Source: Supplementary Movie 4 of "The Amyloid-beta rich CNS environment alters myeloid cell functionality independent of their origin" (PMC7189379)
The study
The authors use 2-photon microscopy through a cranial window in living mice to compare the brain's own microglia with peripherally-derived myeloid cells (PDMCs), with and without amyloid-beta plaques. Mice are irradiated and given bone marrow from tdRFP reporter mice; in CD11b-HSVTK (TK+) animals, ganciclovir pumped into the brain depletes the microglia, and PDMCs take their place.

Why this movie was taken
It is a focal injury test in a non-AD FracGFP;TK+ mouse (CX3CR1-GFP, HSVTK, no plaque transgene), lesioned at most 12 days after surgery. Red is tdRFP, marking PDMCs; the lesion itself is autofluorescent. The lesion was made in the cortex with about 200 mW for 3 s in point-scan mode, and imaging began right afterwards. Single panel; z-stacks about 70 µm thick were taken every minute, and maximum projections were used for analysis. The printed clock runs 00:00 to 00:30, apparently hours:minutes; the supplement says 28 minutes. No scale bar; recorded fields were 300 × 300 µm, but this view may be cropped.

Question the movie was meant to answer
Do PDMCs and their processes react to a focal laser lesion in a brain without plaques, and if so how and how fast?

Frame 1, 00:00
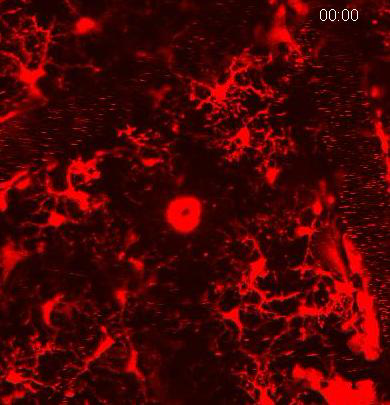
Peripherally derived myeloid cells have settled in this cortex, where ganciclovir has depleted the resident microglia, and the tdRFP they carry from donor marrow fills their cell bodies and branches. The cells are unevenly mature in shape: several carry bushy, finely branched arbors much like those of microglia, while others are compact or elongated with few processes, perhaps because they arrived recently or because their branches are too thin or dim to see. The dense elongated signal along one margin is probably a group of cells lining a vessel, though the marker alone cannot confirm that.

The laser has just destroyed a small spot of tissue, which appears as an autofluorescent ring and should not be read as a myeloid cell. In normal brain, microglia sense ATP and ADP leaking from such damage, largely through P2Y12, and send processes to enclose it within minutes while their cell bodies mostly stay put. The experiment asks whether these blood-derived replacements can do the same.

At this point they show no clear response. A largely process-free zone surrounds the lesion, and the nearby arbors spread in several directions without converging on it. This is effectively the baseline, although damage signals have probably already begun to diffuse outward.

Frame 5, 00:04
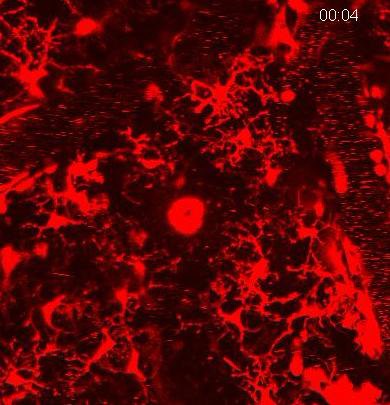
The blood-derived cells are probably beginning to send processes toward the injury, but they have not reached it. On the side toward the large vessel, the branched cells have fuller arbors, with fine tips entering tissue that faces the damage roughly 40 µm from its centre, if the view spans 300 µm. Arbors far from the lesion also look fuller, because the whole field has brightened, yet the gain at this distance is larger than that brightening explains. Cell bodies hold position, so the early response is in the processes, as expected if they sense a diffusing signal such as ATP. On the opposite side, a swollen, dim tdRFP-filled structure, present from the start about 45 µm from the lesion's centre, lies slightly closer. The tissue immediately around the lesion remains nearly empty.

Along the large vessel, rounded tdRFP cells appear, vanish and turn up elsewhere from minute to minute. They are probably donor-derived leukocytes rolling or pausing in the blood, and the short dashes are probably faster circulating cells caught on single scan lines. This strengthens the vessel reading, but does not show recruitment to the wound.

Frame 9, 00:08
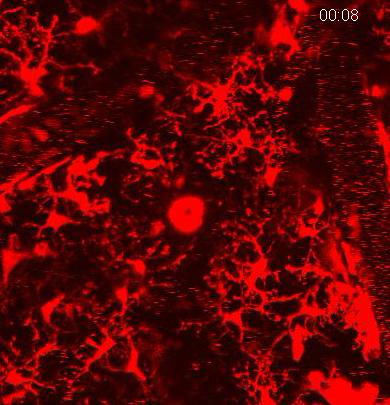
The blood-derived cells are now beginning to enter the gap around the lesion. The clearest advance is on the side away from the large vessel, where the swollen tdRFP-filled structure stretches toward the wound at 00:06–00:07, then regathers closer to its edge, covering about 15 µm since 00:04 at the assumed scale, or nearly 4 µm per minute. Short segments behind it point the same way. It could be a bulbous process tip, like those microglia form at laser wounds, but it is about as large as the rounded donor cells in the vessels, so a small cell crawling to the wound is just as possible. Other, smaller endings appear in the gap, mostly on the same flank. Nearby cell bodies hold position, favouring process extension for those cells, probably steered by a nucleotide gradient. Enclosure has not begun, and the large arbor on the vessel side has advanced little, so the response is uneven.

A second vessel runs beside the elongated, stationary cells. Rounded donor cells lined its wall at 00:07 and were gone a minute later, consistent with transient adhesion or slow flow. Far from the wound, beyond the large arbor, an elongated donor cell creeps steadily along a narrow path, probably a capillary. None visibly leaves a vessel for the wound.

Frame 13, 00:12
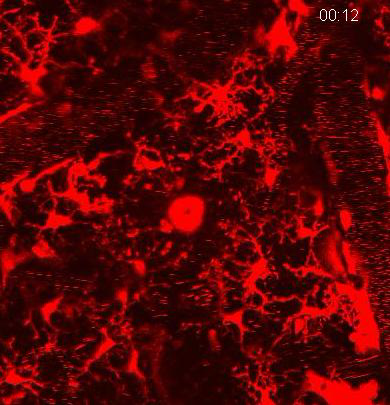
The blood-derived cells have now made first contact with the wound. The swollen tdRFP structure on the side away from the large vessel has closed the remaining gap and touches the lesion's edge. It covered about 7 µm since 00:08 if this view spans the full 300 µm, just under 2 µm per minute, so it slowed as it arrived. In other work, microglial processes approach laser wounds at about 1–3 µm per minute (PMC6513965), and steady movement toward the damage makes a chance change in depth less likely. No continuous stalk is visible, and the structure is broader than most other endings, so a small migrating cell is a real alternative to a process tip.

More small, rounded endings now dot the tissue around the lesion, including on the vessel side, where the large arbor's tips are only slightly closer. These are probably bulbous tips on branches too thin to see. Nearby somata stay in place, so most of the response is process extension, and no closed ring has formed.

Rounded donor cells keep appearing and disappearing along the large vessel, with no sign of exit toward the wound.

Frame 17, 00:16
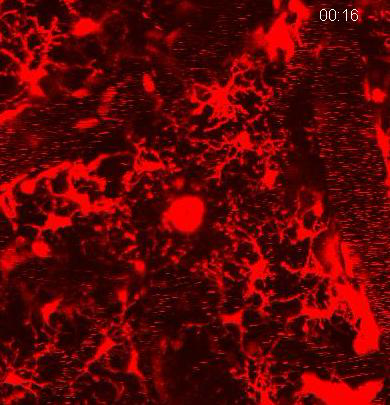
The blood-derived cells are now consolidating contact with the wound and bringing in processes from more sides. The swollen tdRFP structure, which touched the lesion's edge at 00:12, is now lower and broader against it and reads as a bump on its rim. It is spreading over the damaged surface, as microglial tips do, although a small cell settling on the wound would look alike. A fainter second projection has appeared on the rim nearer the second vessel, possibly another contact. The lesion's dark centre has filled in as the whole field brightened, so this need not mean that processes have entered.

Cells beside the second vessel have pushed broad, ragged extensions toward the wound, with rounded endings ahead of them. More endings dot the gap on the large vessel's side, while those on the first-contact flank have thinned, so the balance of the response is shifting toward the large vessel. A dark rim still separates most endings from the lesion, so enclosure remains partial. The cell bodies still hold position.

In the second vessel, several donor cells lie at new places each minute, consistent with slow flow or brief adhesion; none visibly exits.

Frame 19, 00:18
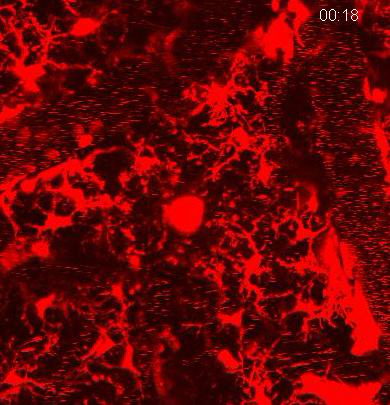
The blood-derived cells are holding the contact they have made, but the contact itself is moving. The swollen structure on the lesion's rim, which first touched the flank away from the large vessel, now sits further round the edge, toward the second vessel. It may be sliding over the damaged surface, as a crawling cell or a mobile process tip would, or one contact may be fading while the neighbouring one grows. Elsewhere the response adds little in these two minutes: the dark rim around most of the lesion persists, and the large arbor on the large vessel's side gains no clear ground.

The tissue lurched while the 00:18 stack was being taken, which smears branches and shifts regions by different amounts. The blunter cells between the two vessels, and the apparent fusion of one rounded ending with the broad extension behind it beside the second vessel, are therefore poor evidence of retraction, soma migration or process growth.

In the second vessel, the donor cells seen at 00:16 are gone at 00:17, and others sit near the wall at 00:18. Far from the wound, another rounded cell appears at 00:17 and remains almost in place a minute later, probably paused in a small vessel rather than recruited.

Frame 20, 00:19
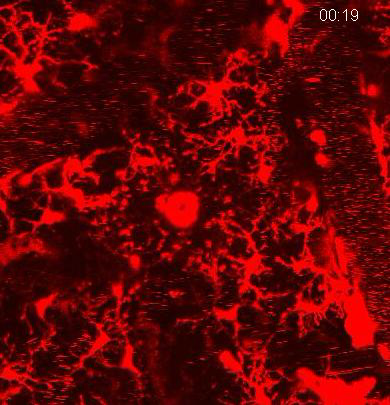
The blood-derived cells keep working at the wound, and the leading contact has clearly changed place. The swollen structure is again a distinct lobe, now on the part of the rim facing the second vessel. It lies about 50° around the lesion from where it sat at 00:14, a path of roughly 15 µm at the assumed scale. The rest of the tissue did not rotate with it, so this is probably a tip or small cell travelling over the damaged surface; replacement of one contact by another is possible.

On the flank facing the branched cells beside the large vessel, more separate endings are resolved than at 00:17, and one faint ending now lies just off the lesion's edge. Beside the second vessel, the broad extensions end in several separate rounded tips, with dark tissue between them and the lesion. The branched cells between the two vessels show long, fine branches around somata that have barely moved relative to their neighbours. The lesion's dark centre is faintly visible again, making its earlier filling a poor sign of process entry.

Donor cells seen in the second vessel at 00:18 are gone, while two appear in the large vessel, consistent with passing leukocytes.

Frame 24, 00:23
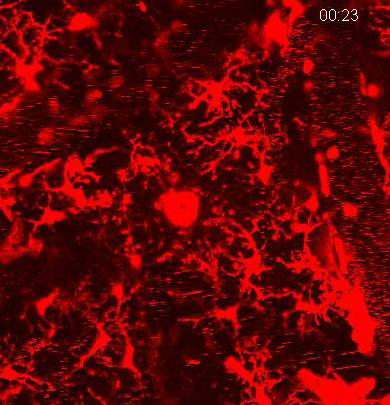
The blood-derived cells maintain their response at the wound but have not closed a ring around it. The lobe on the lesion's rim is briefly drawn into two points at 00:20, then merges more smoothly with the edge by 00:22–00:23, so it is probably spreading over the damaged surface, though blur could contribute. The flank where contact was first made now holds few endings, through retraction or a change in depth. The flank facing the branched cells beside the large vessel keeps its gains, and a small ending remains just short of the lesion's edge there. Nearby cell bodies hold position. Early arrivals are thus fading on one side while the other side holds, so the damage signal has not simply ended.

Both vessels hold few distinct donor cells from 00:20 to 00:22, then several at 00:23. Their simultaneous appearance suggests a change in flow or a passing group, rather than selective recruitment. The elongated form along the large vessel's wall at 00:23 is probably a rolling cell, stretched by its movement during the z-stack. Further along that wall, one donor cell has shifted about 7 µm since 00:21, consistent with slow crawling. The donor cell that paused far from the wound at 00:17 is still nearby. None visibly leaves for the wound.

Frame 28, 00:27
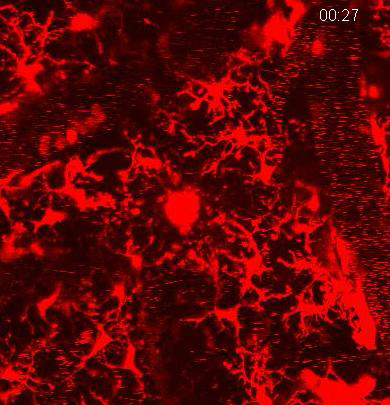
The blood-derived cells hold a directed but incomplete response at the wound, and its growing edge is now on the flank facing the branched cells beside the large vessel. There, a fan of branches on a faint stem, apparently from a wedge-shaped neighbour, has become denser and reaches further toward the lesion. Ahead of it, the small ending that had sat just short of the lesion's edge since 00:19 joins the rim as a pointed bump at 00:27, probably a second tip making contact. On the opposite part of the rim, the swollen lobe shrinks to almost nothing by 00:26–00:27. It has probably flattened against the damage, although retraction or blur could look the same. The broad extensions beside the second vessel gain little, other endings still lie across a dark gap, and nearby cell bodies stay put.

In the large vessel, most donor cells present at 00:23 are gone a minute later, but one near the wall shifts each minute, about 4 µm per minute on average at the assumed scale, away from the wound. This suggests adhesive crawling, though patrolling monocytes in other vessels usually move faster, around 9 µm per minute or more (PMC5742122). The second vessel empties, then holds a row of donor cells at 00:27, again suggesting intermittent flow.

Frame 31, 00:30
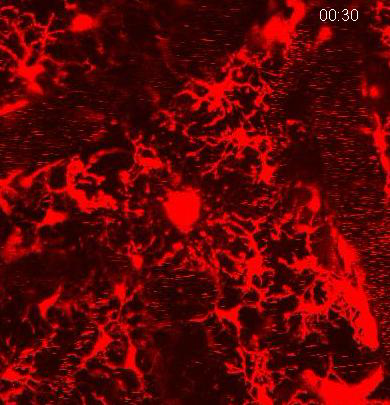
The blood-derived cells end the recording still advancing on the side toward the large vessel, but with no closed ring around the wound. The large arbor there now sends several roughly parallel branches toward the lesion, and the neighbouring fan of branches has separated into distinct fingers pointing at it. Both gained ground through the last minutes, so these cells respond later, and for longer, than those on the flank that made first contact, where few endings remain. The pointed bump on the lesion's edge ahead of the fan persists and broadens into a taper through 00:30. This makes a second process tip settling on the damage more likely, although its stalk is unresolved.

Beside the second vessel, a rounded ending that looked isolated at 00:27 appears joined by a thin link to a fine branch by 00:29–00:30. That supports reading some of these endings as process tips rather than small cells. The broad extensions there gain little, and nearby somata stay put.

Along the large vessel, the shifting donor cell continues away from the wound at 3–4 µm per minute, strengthening the crawling interpretation, while another, present since the start, stays fixed. The row in the second vessel is gone by 00:28, and no donor cell visibly leaves for the wound.

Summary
Blood-derived myeloid cells, marked by tdRFP, occupy this microglia-depleted cortex and respond to focal injury mainly by redirecting processes while their resident cell bodies stay put. At 00:00 the autofluorescent lesion sits in a largely process-free zone. By 00:04 nearby arbors look fuller, partly because the whole field brightens. A swollen structure on the side away from the large vessel, about 45 µm from the lesion's centre at first, advances at up to nearly 4 µm per minute and touches the edge around 00:12. Between 00:14 and 00:19 the contact moves about 50° around the rim, then flattens. Endings on the first-contact flank are densest around 00:08–00:10 and later thin out, while the side toward the large vessel starts late and keeps gaining to 00:30, when an arbor and a fan of branches point at the lesion. An ending beside the rim from 00:19 makes a second probable contact at 00:27, yet no closed ring forms. In other work, microglia home to such wounds by sensing ATP through P2Y12. Bone-marrow-derived brain macrophages in another study lacked detectable P2RY12 (PMC6284018), so the cue and receptor here are open. Donor cells come and go in the vessels without visibly joining the response.

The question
Yes, PDMCs and their processes appear to react in this plaque-free brain. Directed advance is evident by 00:08, first contact comes at about 00:12, and the formerly empty gap continues to fill on the large vessel's side through 00:30, while neighbouring somata hold position. The leading swelling averaged about 2 µm per minute from 00:00 to 00:12, assuming a 300 µm field. It is as large as a circulating donor cell and has no visible stalk, so the first arrival may be a small migrating cell rather than a process tip. The movie answers the question partly: timing and direction are fairly clear, but enclosure is incomplete and lesion autofluorescence hides contacts. In the companion recording of microglia without plaques, processes also advanced but still left a dark gap around the lesion at 00:30, so incomplete closure is not by itself a defect of PDMCs. One lesion of each kind cannot show whether the responses are equal.

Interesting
First, neighbouring PDMCs respond unequally in time: one flank enters the gap early and then empties, while the side toward the large vessel is slow to start and still advancing at the end. This could reflect differing maturity or receptor expression, distance, or depth. I am fairly sure of the asymmetry and unsure of its cause. Repeated lesions, ATP micropipettes and purinergic-receptor staining of the imaged cells would test it.

Second, the leading structure seems to travel around the wound's rim after contact. A small cell crawling over the damage, a mobile process tip, or one contact replacing another could each explain it. Confidence is moderate for the shift in position and low for its identity. Nuclear labelling of donor cells and finer z-sampling would separate a cell from a tip.

Third, one donor cell shifts along the large vessel's wall at about 4 µm per minute, away from the wound, from about 00:21 to 00:30. It may be a patrolling monocyte, although it is slower than those reported in other vessels (PMC5742122), perhaps reflecting endothelium altered by irradiation or ganciclovir. Confidence is moderate for crawling and low for identity. A plasma dye, Ly6C labelling and LFA-1 blockade, compared with unirradiated mice, would test this.

